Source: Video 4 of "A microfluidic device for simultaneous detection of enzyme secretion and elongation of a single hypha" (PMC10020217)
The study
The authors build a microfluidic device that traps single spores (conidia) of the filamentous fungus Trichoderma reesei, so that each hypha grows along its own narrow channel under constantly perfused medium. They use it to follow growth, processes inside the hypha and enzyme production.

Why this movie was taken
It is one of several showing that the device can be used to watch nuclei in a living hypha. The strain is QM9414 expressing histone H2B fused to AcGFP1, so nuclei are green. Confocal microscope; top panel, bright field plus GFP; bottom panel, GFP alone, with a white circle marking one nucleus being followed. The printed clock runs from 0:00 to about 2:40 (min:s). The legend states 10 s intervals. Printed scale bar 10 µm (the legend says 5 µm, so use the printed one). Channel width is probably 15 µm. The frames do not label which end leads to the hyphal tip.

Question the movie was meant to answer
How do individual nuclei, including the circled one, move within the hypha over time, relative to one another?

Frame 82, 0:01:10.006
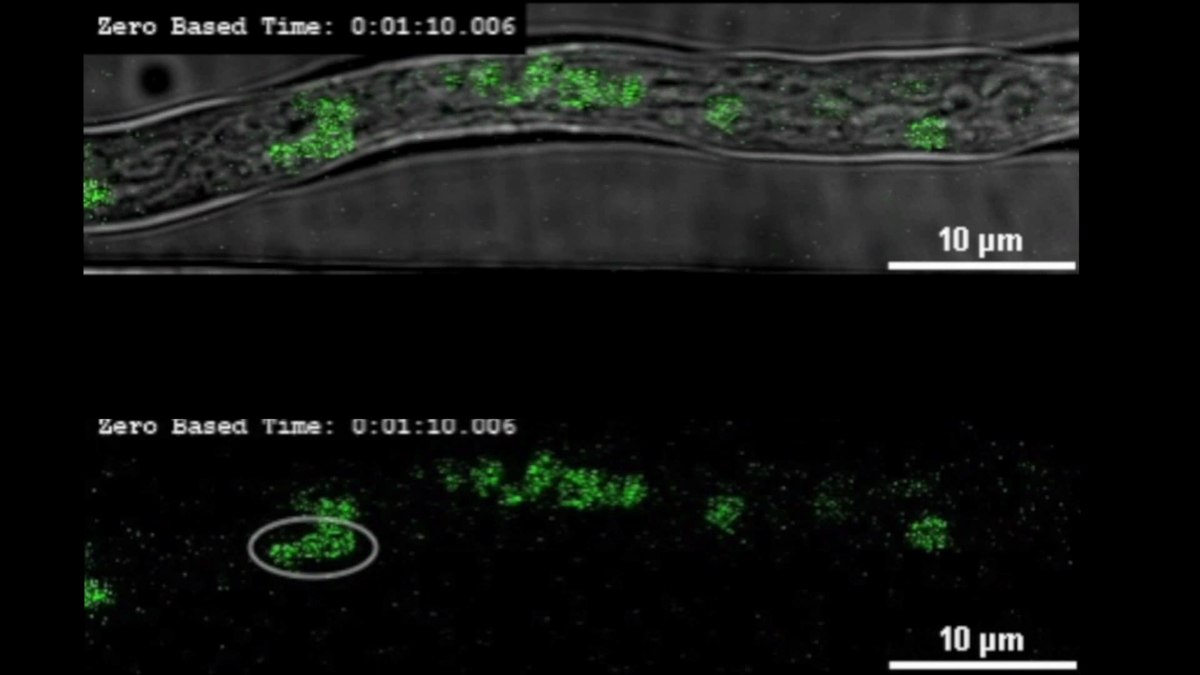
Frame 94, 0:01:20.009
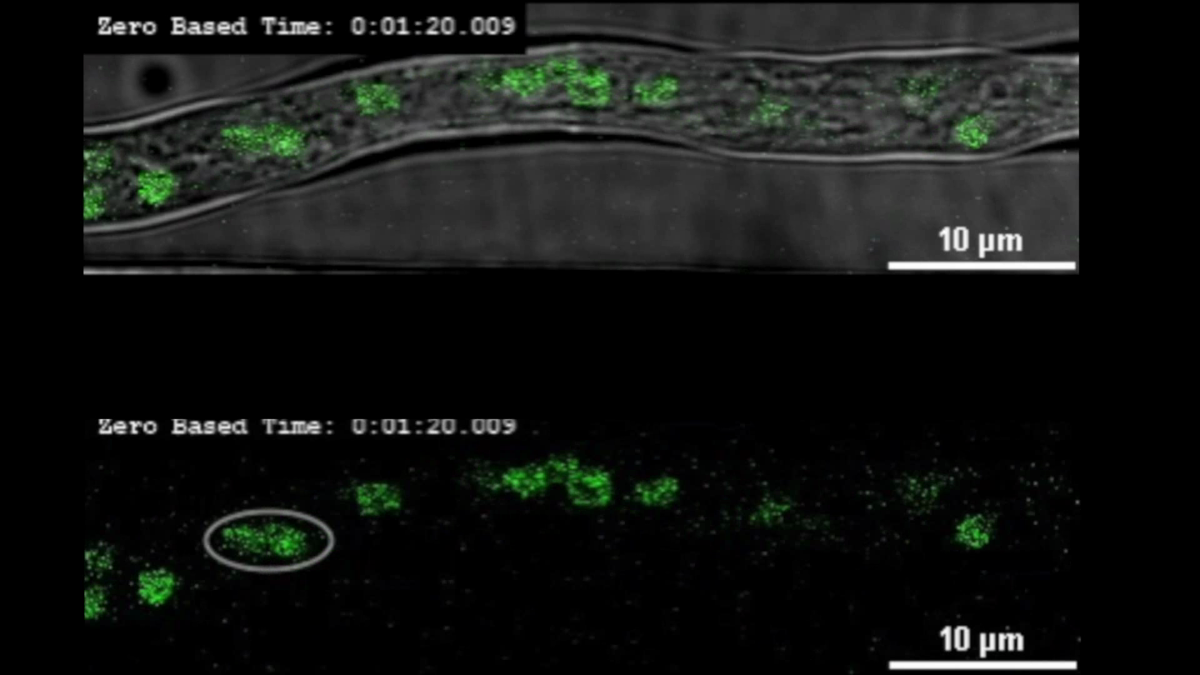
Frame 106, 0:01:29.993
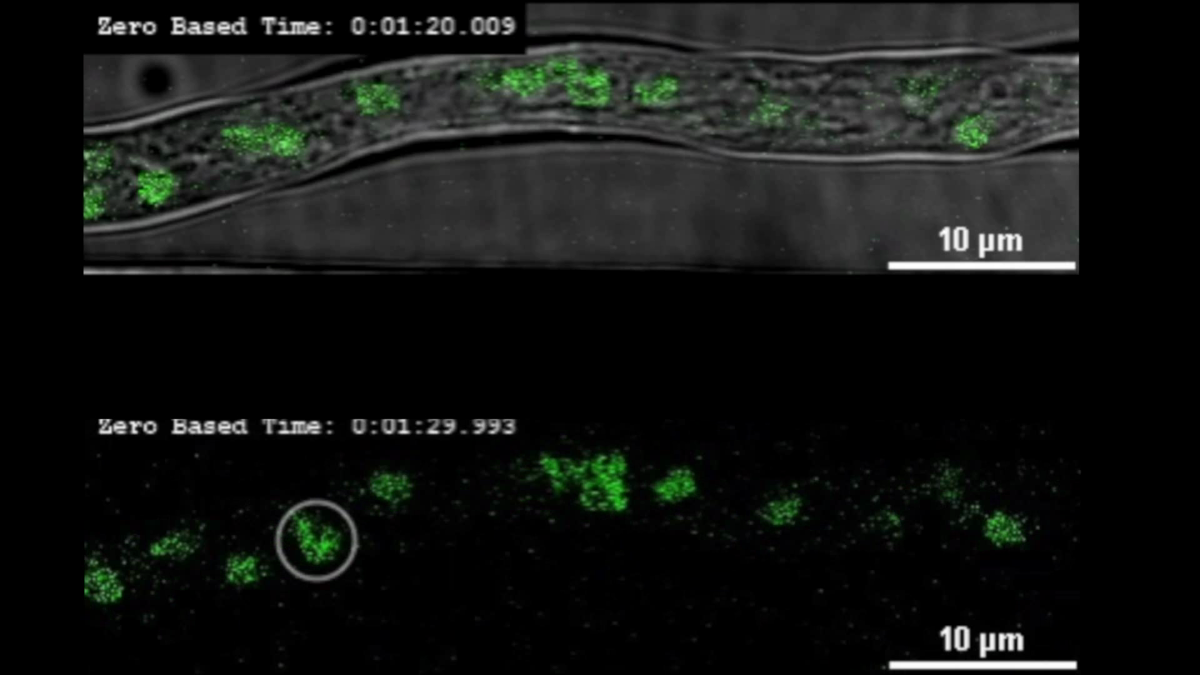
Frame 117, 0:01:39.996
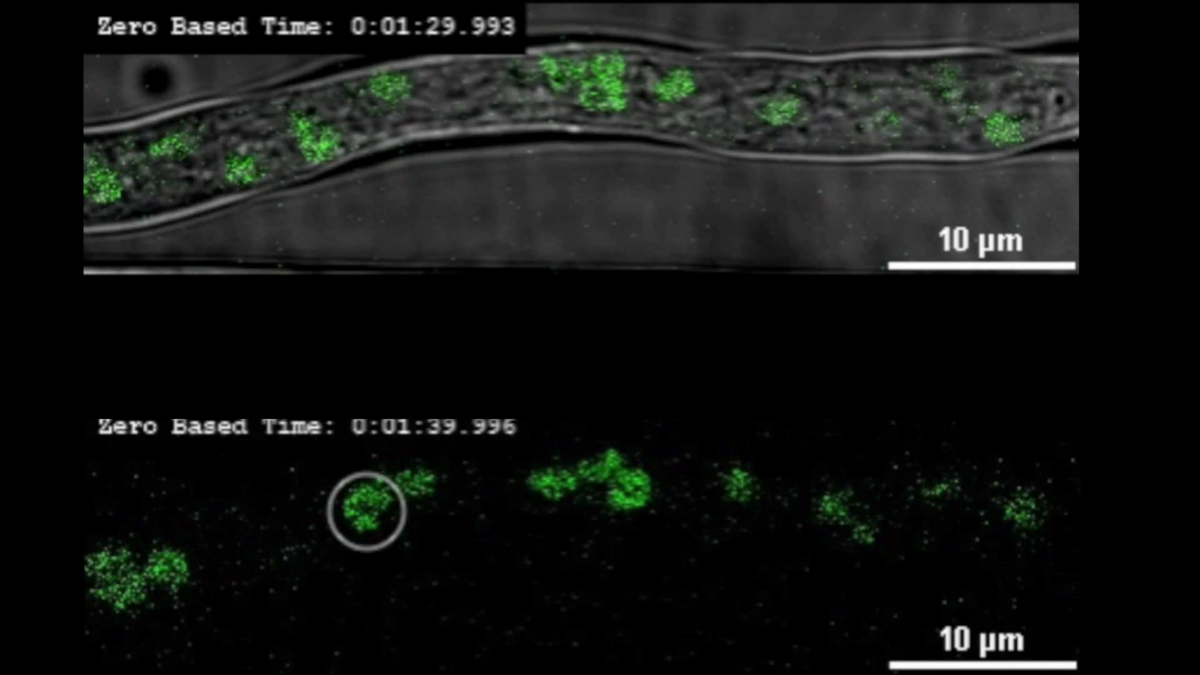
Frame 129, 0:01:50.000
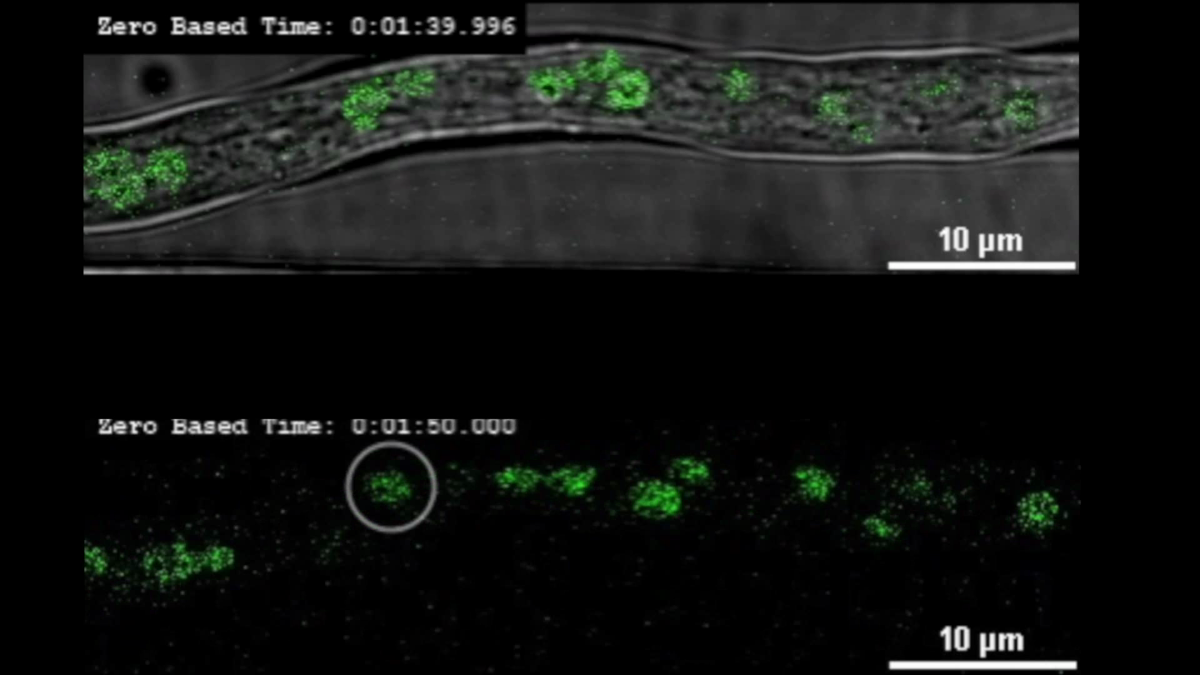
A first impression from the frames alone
A probable septum starts to form across a live nuclear stream, caught by chance. Seen: facing bright points on the two walls become distinct by about 1:10 and strengthen at a nearly fixed site. By 2:40 a faint, patchy line joins them, while neighbouring wall keeps its look. Nuclei pass the site until about 2:00. Known: fungal septa grow inward from a cortical ring and leave a pore. Inference: this is septum initiation, recorded together with the nuclei that will be shared between the two new compartments. The movie was taken for nuclear motion, and the background does not mention septation. The sequence could time compartment formation against nuclear transport in this species.

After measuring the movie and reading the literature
A cross-wall begins forming amid moving nuclei
In one movie made to follow nuclei in a fungal filament, two facing spots on the side walls brighten over about two minutes and a faint line starts to join them, very probably the start of an ordinary cross-wall while nuclei are still passing the spot.

Trichoderma hyphae are tubes holding many nuclei, divided by perforated cross-walls (septa). This movie was taken to show a nucleus moving away from the tip. The first reader noticed two facing bright points on the walls and suggested that a septum was starting. First, what is missing: the recording ends before a plate is complete, and there is no focus series and no wall or actin marker. The event is one site in one hypha.

What is seen is clear on the walls. The movie holds 17 real time points. From about 30-50 s both walls carry a spot brighter than the comparison wall, and it strengthens to a prominence of 83 (top) and 109 (bottom) at 160 s, against null maxima of about 20-30. Onset is 20-40 s earlier than the reader stated. A static speck, the channel edge and the wall on both sides stay steady, so this is not whole-field focus drift. Small teeth and a patchy line appear at 140-160 s, but the line's contrast exceeds every comparison window in only 2 of 3 frames.

The best support is the paper's Video_1, same strain, where 3 of 3 septa form during recording, each within about two to three minutes of first trace. The match is not perfect: early wall marks there are dark rather than bright, and my wall measure was consistent at only one of the two septa tested. Focus could account for the sign; that is untested. Videos 2 and 3 show finished septa. I put septation at about 90%.

Nuclei do share the stage: nuclear signal lies in the septal plane until about 120-130 s, after the wall spots are well formed, and a nucleus straddles a forming septum in Video_1. The empty plane afterwards is only a gap before the next nucleus. The circled nucleus is no guide, because its circle jumps about 11 um in one step. The end of retrograde movement near septum onset is one coincidence. A dark granule parks beside the site in Movie 4, but none was seen at three Video_1 septa.

The paper does not report the event: its figure from this movie stops at 80 s and shows fluorescence only, and another panel shows a septum between 0 and 30 min without comment. Septum formation over minutes is well described in Neurospora, and Trichoderma septa are known to have open pores. This is ordinary biology caught by chance: a pointer to unanalysed septation in these movies, of modest novelty.

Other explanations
1) Whole-field focus or gain drift: about 0.01; speck, channel edge and flanking wall are steady.
2) Local tilt or rotation bringing an already existing septum into focus: about 0.05. For: the site is at the bend crest and moves about 0.4 um; the bright sign differs from Video_1. Against: both walls brighten together, wall 1-2.5 um to either side shows no trend, and nuclei crossed freely with no line at 0-60 s. No z-series, so not wholly excluded.
3) A wall thickening or cortical ring that never becomes a septum: about 0.03; the late teeth and line argue against it, but the line is weak.
4) Nuclei or a vesicle pressed on the wall: below 0.01; spots persist with no nucleus in the plane at 140-160 s.
5) Septation blocks or reverses the nuclear stream: not shown. The empty plane after 130 s is a gap in the queue; the next nucleus is still approaching (x 321, 390, 441, 448 at 120-160 s, read from centroids). In Video_1 a nucleus straddles the left septum at 19.0 min, while it forms.

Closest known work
PMC4011870 (opened), nearest: Neurospora crassa septum development by live fluorescence: actomyosin tangle, ring, ingrowth in about 5.5 min; it states that nuclei and organelles flow through the pore. Same: the process, its order and minute scale. Differs: species, fluorescent markers, no nuclear tracking in the passages read.
PMC12069525 (opened in passages): Trichoderma reesei septa have pores of about 0.23 um, about 85% open, Woronin bodies of about 0.29 um, tipward streaming. Differs: mature septa; no septum formation in the passages read.
PMC4767323 (abstract only): Candida albicans hyphae at 1 frame/min, nuclear division relative to the septal plane.
PMC10287680 (abstract only): septation and nuclear division in Coprinopsis hyphae.
Left as new: only that early septation in T. reesei was caught in bright field at 10 s intervals with labelled nuclei passing, in one hypha.

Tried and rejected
Against or failed: bright-spot measure on Video_1 septa did not reproduce the sign, and the dark measure was consistent at only 1 of 2 septa tested, with an earlier single excursion at 22.5 min from a passing dark granule. The line in Movie 4 fails its strictest null at 160 s. No parked granule in Video_1. Texture cross-correlation for flow failed (mostly 0.1-0.4, erratic shifts), so no flow reversal is claimed. Wall-contour matching for hyphal sliding was unstable, and the wall-width measure in a check jumped between about 10 and 20 px, so only peak and fringe were used. A first line score was mostly masked by nuclei and replaced. The left Video_1 septum scored only after rotation to its tilt. The circled nucleus cannot time passage: its circle jumps from about x 374 to 586 px (about 11 um) between 110 and 120 s, so the label probably switched nuclei (supplied sheets; centroids). One script returned nothing and was rerun.

